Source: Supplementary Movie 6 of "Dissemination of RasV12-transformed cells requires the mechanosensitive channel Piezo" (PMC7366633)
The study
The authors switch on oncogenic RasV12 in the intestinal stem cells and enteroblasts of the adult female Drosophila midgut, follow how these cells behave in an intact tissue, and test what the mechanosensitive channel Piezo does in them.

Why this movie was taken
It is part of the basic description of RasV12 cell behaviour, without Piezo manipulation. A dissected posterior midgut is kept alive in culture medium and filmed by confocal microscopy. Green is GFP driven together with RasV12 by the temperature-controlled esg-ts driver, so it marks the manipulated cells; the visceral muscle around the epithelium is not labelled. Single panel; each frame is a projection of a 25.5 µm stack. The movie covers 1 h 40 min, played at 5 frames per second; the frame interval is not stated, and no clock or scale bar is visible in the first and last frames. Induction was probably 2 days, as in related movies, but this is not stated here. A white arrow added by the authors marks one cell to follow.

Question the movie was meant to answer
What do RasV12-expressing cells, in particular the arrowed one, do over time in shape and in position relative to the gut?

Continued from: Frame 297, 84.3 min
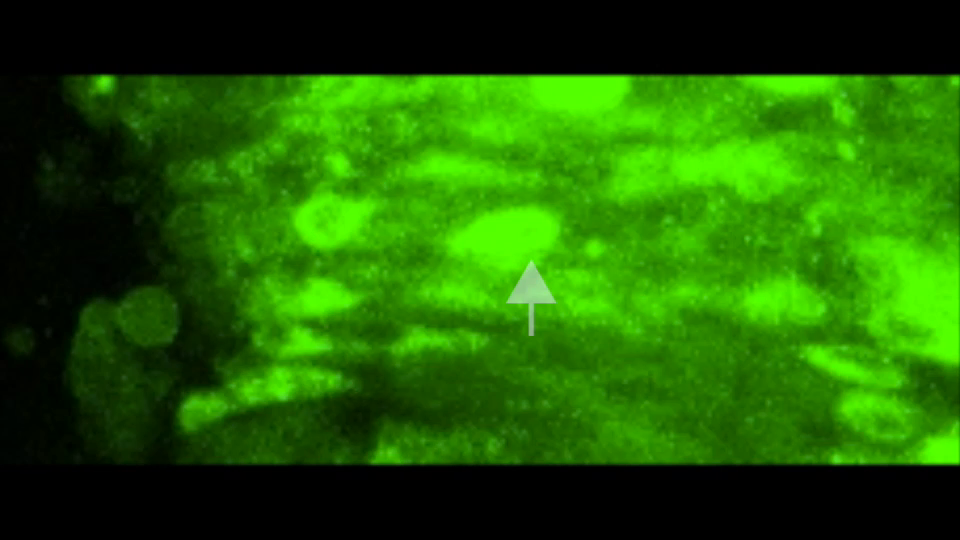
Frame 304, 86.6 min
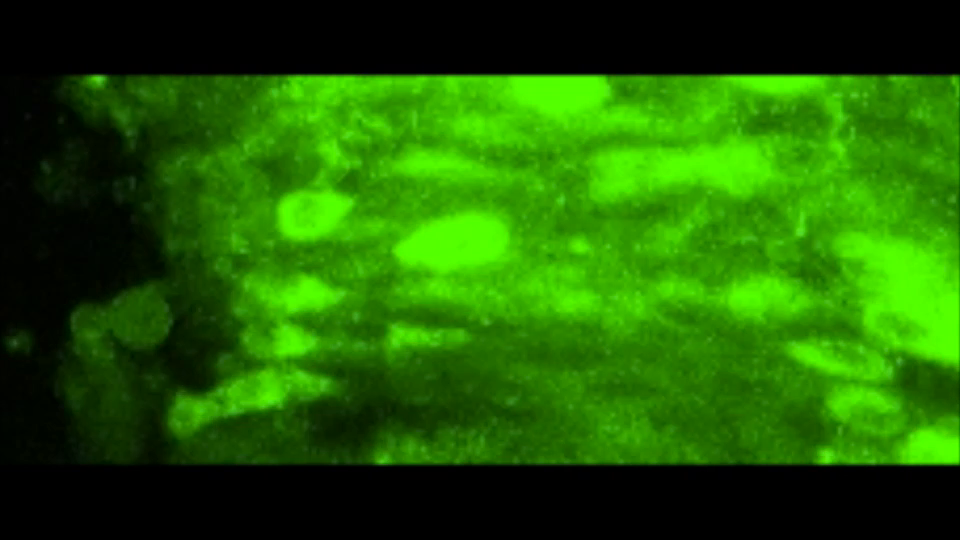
The arrowed RasV12 cell now clearly outpaces its surroundings, which is the strongest evidence so far that it crawls toward the gut margin. Over two recorded images, about 4 minutes, it advances about half its own length, three times as far as most neighbours. The gap to the small body behind it nearly doubles, while the gap to the teardrop cell ahead shrinks by about 40%. Cells ahead, behind and on both flanks move by similar amounts, so passive shear would have to act on a layer containing mainly this cell. That is now less likely, though the projection cannot exclude it.

The cell's length hardly changes: its narrow front sharpens while its broad rear keeps up. That fits front extension coupled to rear retraction, probably by RasV12-altered actomyosin and adhesion, although no separate protrusion is resolved. It remains within the apparent gut outline, so this is movement within the tissue, not a visible exit through the wall.

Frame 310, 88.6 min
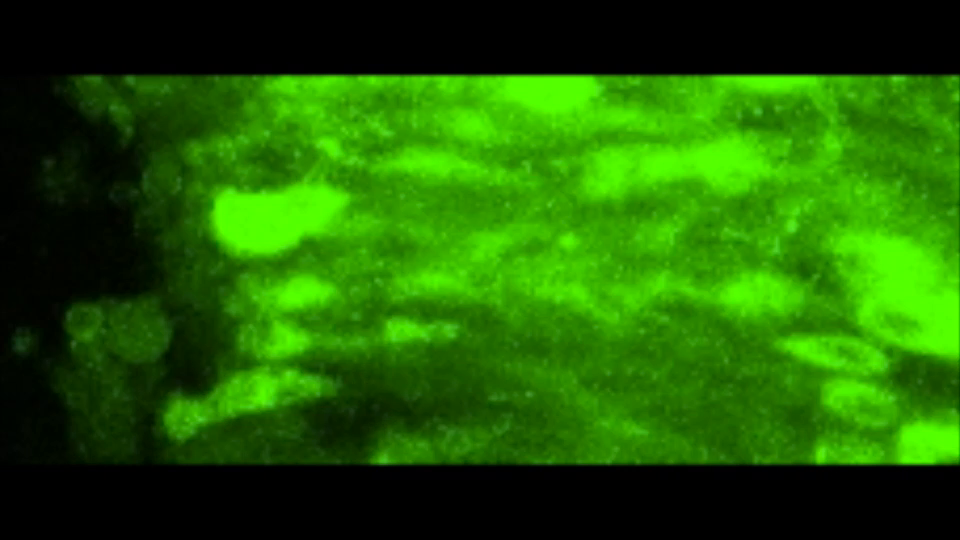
The arrowed RasV12 cell abruptly lunges toward the gut margin. Its front advances more than one and a half cell lengths between two recorded images, that is, within about 2 minutes, after covering only about a quarter of a cell length per image before. The small body behind it and the flanking cells shift only slightly, so tissue creep cannot account for this. Such a jump probably means the cell lost its grip and slid, was squeezed forward by pressure or muscle tension, or poured into a bleb-like front; what happened inside those 2 minutes was not recorded. It also shows that the steady front-and-rear crawling I proposed earlier is not enough by itself.

The cell now reaches or overlies the teardrop cell, whose tail still projects behind the joint mass. Its front, beyond where the teardrop cell's front had been, is broad and rounded rather than pointed, so the taper was lost as it moved. Because the projection merges depths and the signal is saturated, the two could be overlapping at different levels or touching; fusion is not shown. The cell remains within the apparent gut outline, near its margin.

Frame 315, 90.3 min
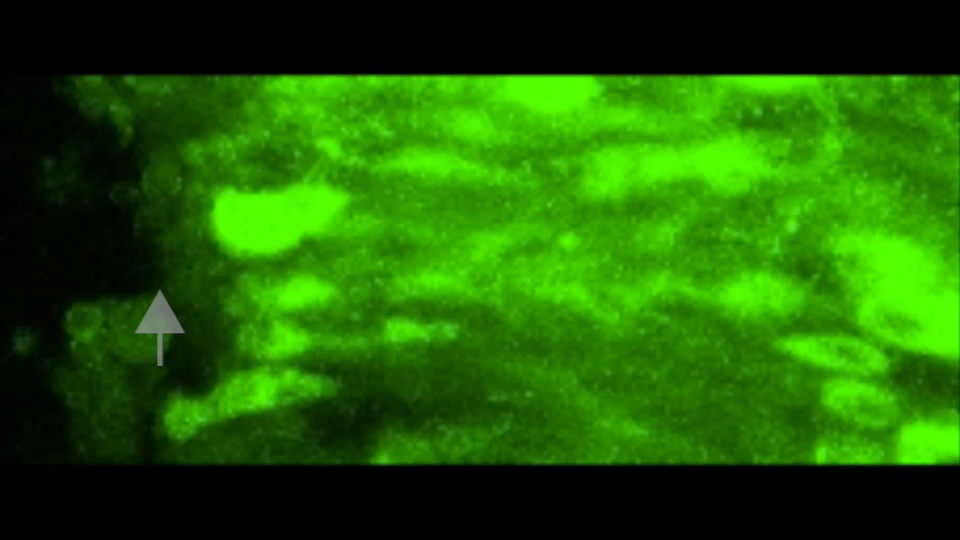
The RasV12 cells and the surrounding gut show no change here. The joint mass formed by the arrowed cell and the teardrop cell, the cells around it and the free bodies outside the tissue all keep the same outlines and positions, so this is one recorded image repeated, not a pause after the lunge. It cannot show whether the arrowed cell has regained its grip, is still sliding, or will separate from the teardrop cell.

The authors' arrow returns, but its tip lies in the dim zone at the gut margin, just ahead of the mass rather than on it. They are probably drawing attention to the boundary the cell is approaching, although no distinct bright cell or protrusion is visible there. The mass still lies within the apparent gut outline, with a rounded front and a tail behind, so the cell has come close to the edge but has not visibly left the tissue.

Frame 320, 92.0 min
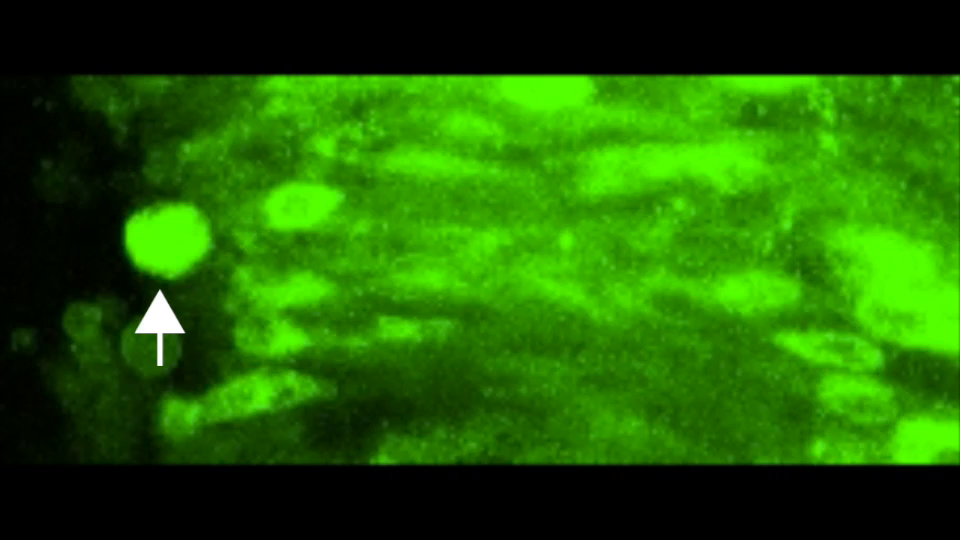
The arrowed RasV12 cell breaks clear of the teardrop cell and reaches the gut's outer margin as a compact ball. Within about 2 minutes its front advances rather more than one cell diameter, leaving a dim gap behind, while the teardrop cell and its neighbours shift only slightly. The clean separation shows that the two cells had overlapped or touched, not fused, and the remaining cell is now a short oval with a faintly darker centre.

Almost the whole arrowed cell now lies beyond the bright tissue, and its leading side projects past even the dim fringe into the medium. This is the first good evidence that it is leaving, not just moving within the gut. Its rounding probably reflects lost adhesion or confinement, letting cortical actomyosin tension pull it toward a sphere. Active squeezing through the wall, or expulsion by muscle tension or tissue pressure, could both produce this. In the authors' Supplementary Movie 5, another RasV12 cell hangs at the margin and blebs for over an hour before detaching; no such blebbing phase is seen here. With muscle unlabelled and depth merged, crossing of the wall cannot be separated from exit through a damaged place.

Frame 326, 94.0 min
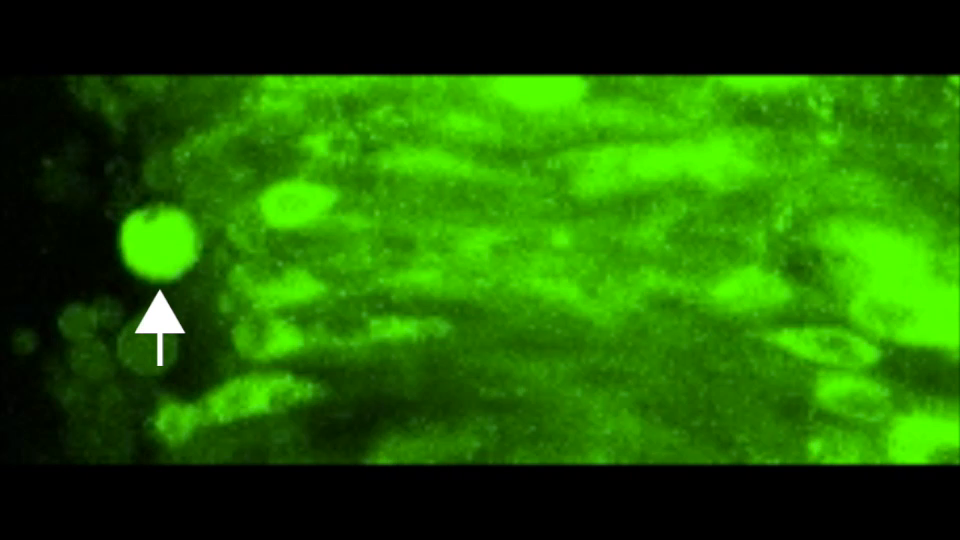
The arrowed RasV12 cell finishes rounding up at the gut margin and stops outpacing the tissue. In one real step, followed by a held image, it goes from a slightly broad oval to a nearly perfect sphere. It shifts outward only about as far as the teardrop cell behind it and many other cells, so this small advance is probably shared tissue creep, not crawling.

A sphere is the shape expected when cortical actomyosin tension is no longer opposed by adhesion or neighbours, which supports the cell having lost most of its confinement. Its strong GFP signal shows that its membrane has not ruptured, unlike what a lysing cell would show, though early death cannot be excluded. A small dark notch near its rim could be a vacuole or a surface indentation; saturation hides the rest of the interior.

The dim gap behind the cell persists with no visible tether, but a thin one could go undetected. The exit route remains unresolved.

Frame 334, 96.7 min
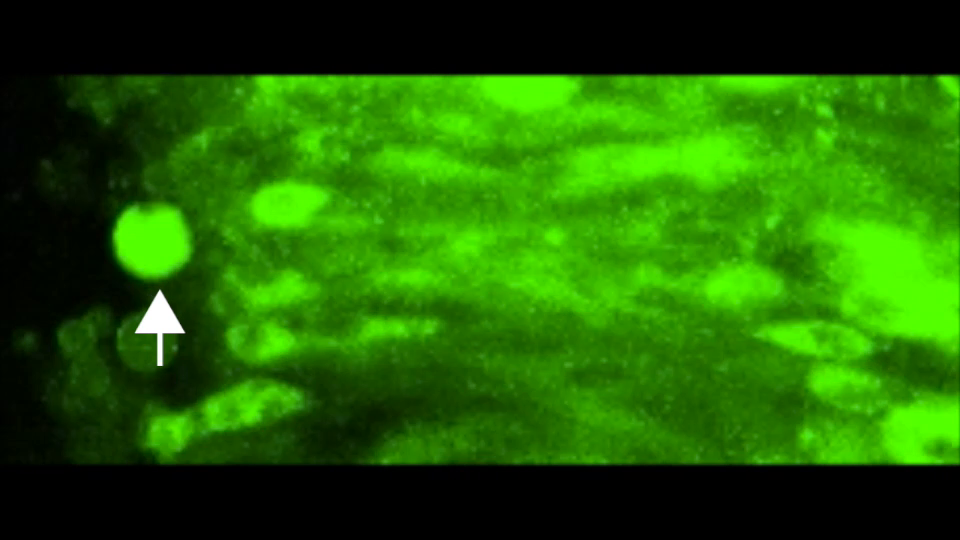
The arrowed RasV12 cell stays a sphere at the gut margin and shows no renewed crawling. Over two recorded images, it shifts outward with the tissue in the first, then barely moves in the second while the teardrop cell behind it still creeps forward. Their gap therefore does not widen, which suggests the cell is no longer propelling itself. The faint round body nearby hardly moves, so the shift is not simply the whole sample sliding.

The cell keeps its size, smooth outline and strong GFP signal, arguing against rupture or ongoing blebbing. Its rim notch persists as it moves, so it is probably a real indentation or vacuole. With no visible protrusion, the cell is probably held in place by residual attachment or simply resting against the margin.

The other bright RasV12 cells remain within the tissue, many of them still elongated, so no second bright cell is leaving in this interval. The exit route is still unresolved.

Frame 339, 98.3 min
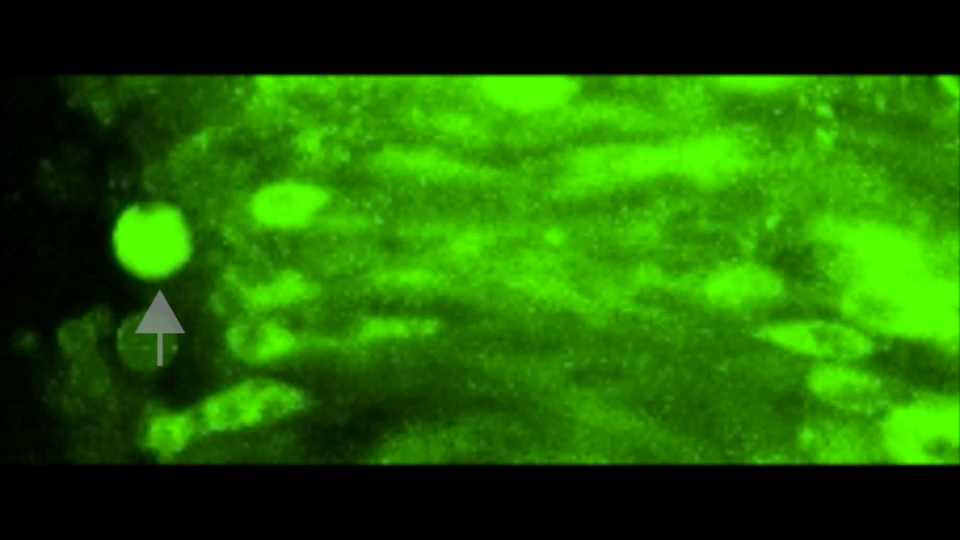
The RasV12 cells and the gut show no change here. The arrowed sphere with its rim notch, the teardrop cell behind it and the free bodies outside the tissue keep exactly the same outlines and positions while only the authors' arrow fades, so this is one recorded image repeated. It therefore adds no evidence that the cell has settled at the margin or remains attached there.

The view does show the state the cell has reached: a smooth, strongly GFP-positive sphere outside the main tissue edge, separated from the teardrop cell by a dim gap. That fits an intact cell that has lost most of its neighbours' grip, although the projection cannot show whether it passed through the muscle or left by a damaged place. The faint round bodies nearby could be cells or vesicles that left before or during filming, so this may not be the only departure.

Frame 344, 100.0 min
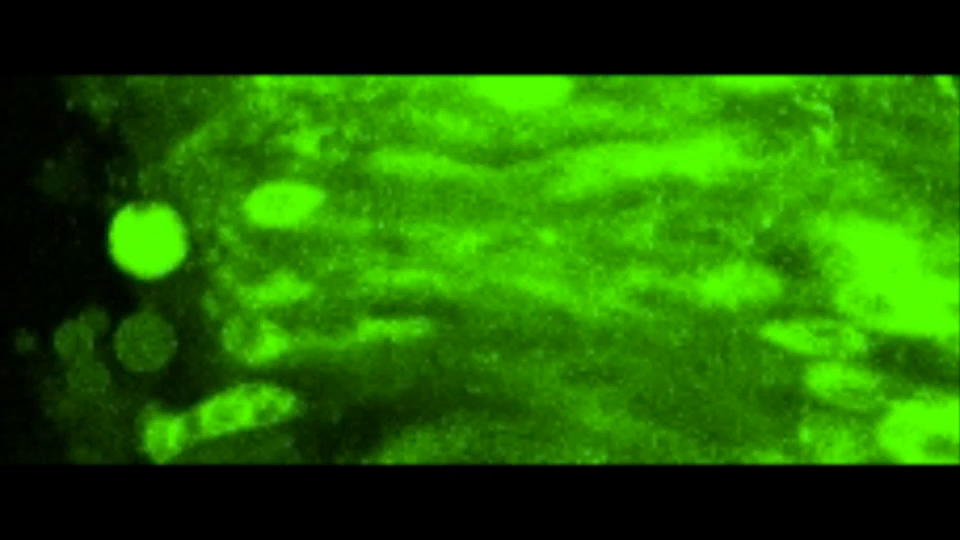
The arrowed RasV12 cell ends the movie as an intact sphere at the gut margin, carried by the tissue rather than propelling itself. In one last recorded image it moves outward about as far as the teardrop cell behind it, so their gap stays nearly constant. The faint round body nearby hardly moves, which fits continued creep of the margin. The sphere's size, rim notch and strong GFP signal persist, again arguing against rupture.

The bent row near the edge resolves into adjoining cells with dimmer interiors, so these neighbours still adhere. The dim material outside separates into small round bodies, which could be shed cells, vesicles or fragments.

Overall, this cell slowly shortened for about an hour, re-elongated, advanced toward the gut margin ahead of its neighbours, lunged, then detached and rounded up outside the apparent edge, the last two moves each within about 2 minutes. Active migration probably contributed, but expulsion and exit through a damaged place remain possible; crossing of the muscle is not shown.

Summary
In the adult fly midgut, stem cells and enteroblasts normally stay at the base of the epithelium and replace lost cells. Here esg-ts drives RasV12 with GFP in them, and persistent Ras signalling can alter growth, actin and adhesion. GFP-positive cells already crowd the tissue at 0 min. For about the first 55 min the dissected gut bends and creeps while the arrowed cell stays nearly in place but slowly loses its taper; by 62.5 min it is about a third shorter. From 56.5 min the tissue surges toward the gut margin, then slows. From about 63 to 78 min the cell re-elongates from a blunt wedge to a lens, and from 78 to 87 min it moves two to three times as far as its neighbours. By 88.6 min it lunges to the teardrop cell ahead, by 90.6 min it has separated, and it is a sphere beyond the apparent tissue edge from 94 to 100 min. Most other cells remain inside, several still elongated. Each recorded image covers about 2 minutes and is repeated for several frames.

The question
The movie answers this partly. Shape and position are clear: the arrowed cell is tapered (0 min), shortens (30.4–62.5 min), becomes a compact lens moving toward the margin (79.9 min), meets the teardrop cell (88.6 min), and ends as a separate sphere outside the apparent edge (92.0–100.0 min). The authors' caption calls it a cell that exits the midgut. The margin is probably the tube's flank: elongated cells meet it at right angles, as they do along the flanks in the authors' other guts, including controls without RasV12. The cell therefore probably moves around the tube rather than along it. Its movement relative to neighbours at 78–87 min supports active migration, but the lunge could be expulsion by muscle tension or tissue pressure. Crossing of the muscle is not shown, because muscle is unlabelled, depth is merged, and the wall could be damaged. Identity across the unmarked period rests on continuity and the authors' arrow. One cell cannot show how common this is.

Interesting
1. The arrowed cell advances by about a quarter of its length per 2-minute image, then lunges more than one and a half lengths in one image. It may have been held by adhesion or a narrow gap and then released. The lunge is clear, this cause is a guess. The tissue surge about half an hour earlier could have built up pressure, also a guess. Faster imaging with labelled muscle and F-actin, with muscle contraction blocked, could separate crawling from expulsion.

2. The cell rounds on leaving but keeps strong GFP and a rim notch. It may be alive and freed from confinement, or dying early by detachment. An intact membrane is likely, survival uncertain. The cell in Supplementary Movie 5 blebs for over an hour before detaching, while none is resolved here, so RasV12 cells may leave in more than one way. A live caspase sensor, a dye that enters dead cells and longer filming would test this.

3. Its neighbours behave differently: the teardrop cell passes through ring and tailed shapes but stays inside, while the row near the edge still contains adjoining cells at the end. RasV12 level, cell identity or adhesion could set who leaves. Different fates over this movie are fairly certain, the cause is not. Delta and Su(H) reporters, a cadherin marker and depth-resolved tracking across many guts would help. The faint round bodies at the margin could be shed cells or large vesicles, which a membrane and a nuclear marker would separate.

